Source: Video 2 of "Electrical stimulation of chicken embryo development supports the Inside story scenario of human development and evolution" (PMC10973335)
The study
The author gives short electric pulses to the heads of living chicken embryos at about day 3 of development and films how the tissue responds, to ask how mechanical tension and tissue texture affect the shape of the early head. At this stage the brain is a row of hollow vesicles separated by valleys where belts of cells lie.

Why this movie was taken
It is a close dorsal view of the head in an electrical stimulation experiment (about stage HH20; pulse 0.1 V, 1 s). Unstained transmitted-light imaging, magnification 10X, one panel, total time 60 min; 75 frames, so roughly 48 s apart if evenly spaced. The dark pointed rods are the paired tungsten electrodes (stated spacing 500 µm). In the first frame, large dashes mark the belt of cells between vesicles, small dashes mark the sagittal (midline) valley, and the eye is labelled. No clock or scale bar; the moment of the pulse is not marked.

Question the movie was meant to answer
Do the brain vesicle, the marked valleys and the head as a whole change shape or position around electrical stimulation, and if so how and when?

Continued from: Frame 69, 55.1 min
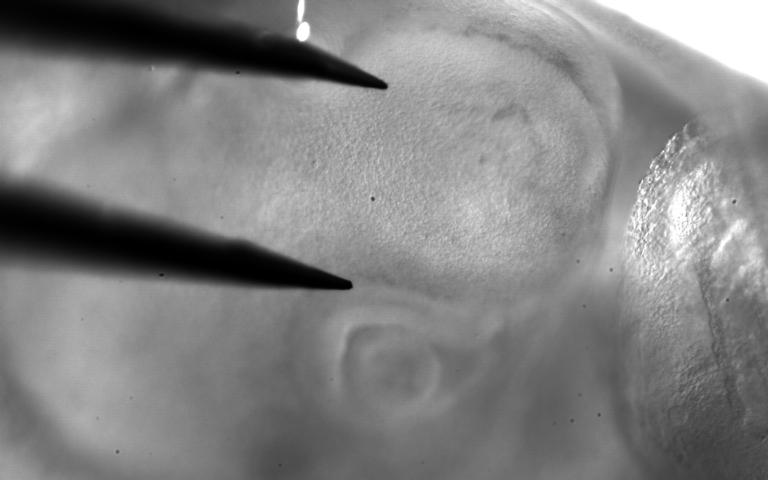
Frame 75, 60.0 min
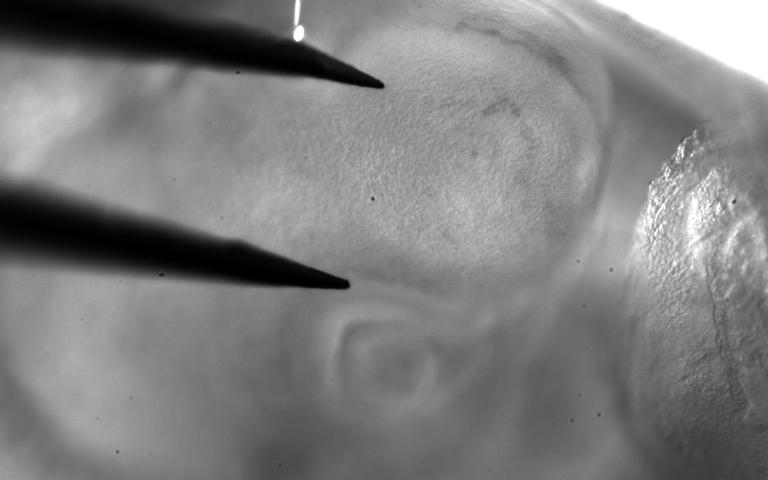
The vesicle makes one last shift toward the electrodes and midline and then nearly stops, while the cleft beyond it keeps opening. Surface cells near the belt and at the far end both move about 24 µm, most of it in the two steps to 56.8 min. The larger step, about 12 µm, also carries the eye by about 8 µm, so it is a small jolt of the whole head. In the last three minutes the vesicle moves only about 5 µm. The neighbour's near edge backs away by about 20–35 µm over the interval, so by now the separation comes largely from the neighbour's side.

The belt side is carried as far as the far end and the surface keeps its spacing, so there is no new shortening here. Surface grain softens as the focus changes.

The neighbour's retreat is hard to explain by belt contraction alone; backward turning of the head, or movement of the neighbour itself, probably contributes. Over the hour the head has turned and the vesicle's surface has closed up by about 13% along its length and 20% across, mostly in the first half, while the outline stayed rounded and unpuckered. Without a marked pulse or unstimulated control, the cause remains unresolved.

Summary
At this stage fluid pressure probably stretches each brain vesicle's wall, while contractility and adhesion resist it; the valleys are thought to act as stiffer hoops. This movie shows movement and shrinkage but cannot show those forces.

The annotated view is held until about 4 min. Focus changes near 6 and 9.7 min, and brief blurring of the neighbouring tissue near 12 and 15 min, are not rocking of the vesicle. From about 10 min the head creeps toward the electrodes at about 4 µm per 48 s step, and the vesicle's surface closes up in both directions. By 26.8 min it has lost about 10% of its length and 15% of its width in view, nearly 20% of each near the belt. Movement then quickens, peaks near 34 min at about 12 µm per step, and slows without stopping until about 57 min, with little further shrinkage after about 35 min. The cleft beyond the vesicle opens from about 40 min.

Over the hour, belt-side cells travel about 200 µm, crown and far-end cells about 300–325 µm, the rim somewhat over 200 µm, the eye about 160–190 µm and the head's outer edge about 25 µm, taking the tip spacing as scale. The head rotates, probably backward, away from the tissue in front of it.

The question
The movie largely answers what changes and when. The vesicle shrinks first (about 10–35 min) and moves fastest afterwards (about 28–40 min). The surface lying along the belt shortens by about a quarter, and in the first 20 minutes the sagittal crease and the lateral flank approach each other. Rigid tilt foreshortens a nearly flat patch in only one direction, so shortening in both directions near the belt is best read as real, although the curved surface makes its size approximate. Nothing puckers. This agrees with the study's own legend, which describes belt contraction, brain reduction, a constricting sagittal valley and retrograde rotation of the whole head. Deepening of the valley cannot be separated from focus.

Whether stimulation caused it is unanswered: the pulse is unmarked and this movie contains no unstimulated control. The study's legends also report backward rotation without stimulation, attributed to handling (Video 19), and brain shrinkage with backward rotation when the heart weakens or the embryo bleeds (Videos 11 and 12).

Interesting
1. The looping lines and the surface grain around them move together, much further than the vesicle's rim. The rim is probably just the outline of a turning dome, with new surface rolling into view at the far end. The pattern of lines shrinks to a short curve by 60.0 min, perhaps from focus, emptying vessels or flattening folds. Labelling vessels and surface cells, then tracking both in three dimensions, would separate these.

2. Shrinkage comes before the fastest rotation and is strongest near the belt. Contracting belt cells could shorten the wall and then pull the head back; falling blood or lumen pressure could do both. I cannot choose from this movie. Recording lumen pressure and heartbeat, with and without a pulse, or blocking myosin, would test this.

3. The vesicle first meets its neighbour, then parts from it, and near the end the neighbour itself retreats. Its surface is wrinkled while the vesicle's is smooth apart from fine grain. It may be the heart or chest region, or a slack membrane over it, instead of another brain vesicle; this is a guess. Membrane labelling would identify the layer, and repeated depth scans would show which side moves.

